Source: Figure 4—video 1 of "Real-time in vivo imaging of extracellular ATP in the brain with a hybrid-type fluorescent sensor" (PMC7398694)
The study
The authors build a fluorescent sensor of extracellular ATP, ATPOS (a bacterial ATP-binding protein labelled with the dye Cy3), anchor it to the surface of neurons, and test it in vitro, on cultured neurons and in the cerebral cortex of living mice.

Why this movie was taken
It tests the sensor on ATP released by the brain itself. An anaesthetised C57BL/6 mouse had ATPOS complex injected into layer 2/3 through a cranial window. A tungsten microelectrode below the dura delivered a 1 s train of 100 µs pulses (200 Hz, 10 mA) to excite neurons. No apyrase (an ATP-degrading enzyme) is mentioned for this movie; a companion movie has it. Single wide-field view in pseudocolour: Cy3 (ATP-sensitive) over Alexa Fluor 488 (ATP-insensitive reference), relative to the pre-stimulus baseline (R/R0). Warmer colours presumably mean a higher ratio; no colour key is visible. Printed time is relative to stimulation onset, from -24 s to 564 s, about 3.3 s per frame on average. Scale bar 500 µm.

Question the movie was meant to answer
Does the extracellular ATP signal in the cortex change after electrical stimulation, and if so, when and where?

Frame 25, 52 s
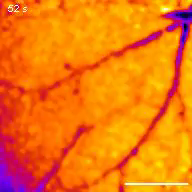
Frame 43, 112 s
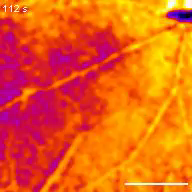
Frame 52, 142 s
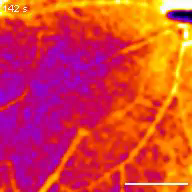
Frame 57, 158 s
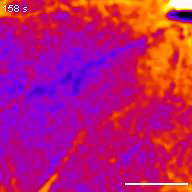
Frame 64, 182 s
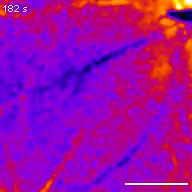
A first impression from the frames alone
Tissue reached first stays high longest, so response duration is graded in space. Seen: the far half starts falling from about 92-112 s, although it was recruited last, while tissue near the electrode stays at its highest beyond 100 s and falls only after about 132 s. Its last patch shrinks in place by 182 s. A fixed-duration pulse travelling outward would recover in the order of recruitment, and it does not. Inference: duration may be set by how strongly cells were driven, by local energy or oxygen supply, by ectonucleotidase capacity, or by a blood-volume change with its own geography. If it is ATP, exposure of P2 receptors, and later of adenosine receptors, would differ greatly between sites that reach a similar peak.

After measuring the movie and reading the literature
ATP-sensor signal fades by area, not arrival order
In one movie of a shocked mouse cortex the ATP-sensor signal spread as an orderly ring but faded roughly 20-40 seconds earlier on one side of the window than on the other, even where the ring arrived at the same time, and changes in the blood vessels could explain part or all of that.

A brief strong shock to the cortex starts a wave that the authors identify with cortical spreading depression. First the limits: this is one wave in one window. The electrode was not moved, there is no ATP-insensitive control, and the two colour channels are not available separately. The cause of any recovery pattern is therefore untested.

What is seen is clear. The rise is radial (rank correlation of onset with distance 0.99). The fall is not. Where two tiles were reached at least 10 s apart, the first-reached one lasted longer in 2452 of 2689 pairs and also recovered at a later clock time in 1944 of 2689. The first reader's observation stands as a trend, with many exceptions.

The proposed rule is weaker. Position across the window predicts recovery better than distance (65 versus 32% of variance), and adding distance raises this only to 66%. In tiles reached at the same time, the right side recovered later in 220 of 231 pairs. I chose the left-right axis after seeing the map. Distance is also not irrelevant: inside the right third recovery comes earlier by 13.5 s per mm outward, while in the middle third the trend reverses. So part of the reader's grading survives near the electrode.

The fall has two steps. The first, at about 105-109 s, is strong on the left and nearly absent in the angle between the vessels. The second comes near 148 s, within 5 s at 68% of sampled sites. Several vessels go dark, bright and dark over this period. The dyes use different colours and Methods give no haemoglobin correction, so blood changes could alter the ratio. Apyrase halves the response, which supports ATP in the peak but does not validate the shape of the fall.

The apyrase movie agrees only in part. Early-reached tissue again lasted longer (1624 of 2215 pairs), but late-reached tissue did not usually recover first (only 661 of 2215), the left-right direction was opposite, and no common second step was found.

The source paper already plots staggered rise with nearly coincident fall in Fig 4C, without comment; I reproduce it. Its diagonal misses the early-recovering side. Fig 4E-H and both relevant supplements add no recovery map. A published model already lets perfusion set recovery time, and mouse arterioles constrict then dilate in this condition. What is left as new is a single-movie map with an undecided cause: a modest result, and a caution against reading late ratio maps as ATP exposure.

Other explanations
1) Stronger drive near the electrode grades duration with distance (0.2, as the main rule). For: half-decay falls 13.5 s/mm inside the right third, and peak falls with distance. Against: no such gradient in the left third and the opposite in the middle third; 522 um upper-left tissue, reached at 12 s, half-falls at 105 s, whereas 1169 um lower-right tissue, reached at 32 s, half-falls at 148 s. A local effect within ~400 um is possible.
2) Fixed-duration travelling pulse: excluded here; it predicts half-decay slope +1 on onset, measured -0.58. In the apyrase movie the correlation is weakly positive (+0.25 to +0.30), with duration still shortening.
3) Sensor saturation, loading or ectonucleotidase differing by region: not testable from a ratio alone (0.15 as a contributor). For: half vs peak rho 0.61. Against: peak adds no explained variance after x and distance (0.66 both).
4) Motion, focus or display: unlikely for the side difference (shifts <0.65 px). A lamp or focus event at 148 s is not fully excluded.
5) Second or receding front: not supported; the last patch shrinks in place.

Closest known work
Nearest: PMC7398694 (source, opened): same movie, Fig 4C already plots staggered rise with nearly coincident fall. Left as new: only the map showing that onset-matched areas recover at different times, in one movie.
PMC3743836 (opened, passages): model of spreading depression in which oxygen supply and vessel calibre set recovery time. Same: perfusion can set duration. Different: simulated potassium and voltage, no ATP, no map.
PMC7393358 (opened, passages): spreading depression propagates unevenly in rodents, with vessels among the factors. Different: front direction, not recovery or ATP.
PMC6594042 (opened, passages): mouse arterioles constrict (49 s under anaesthesia) then dilate. Same: vascular change on this time scale. Different: no ATP, no spatial duration.
Search listings only, unopened: PMC10454766, PMC11318408, PMC12119086.

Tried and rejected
Distance as the main rule (R2 0.32 against 0.65 for x; but -13.5 s/mm survives in the right third). Fixed-duration pulse (wrong slope). Threshold choice: at 85, 70, 50 and 30% the fall time tracks x (0.72-0.76) more than onset (-0.28 to -0.46). Peak height as an independent predictor (no gain). Motion. Same geography in the apyrase movie: direction reversed, different window. Common second step in the apyrase movie: not found. Causal order of vessel and tissue changes: not resolvable at ~3.3 s per frame in a ratio.

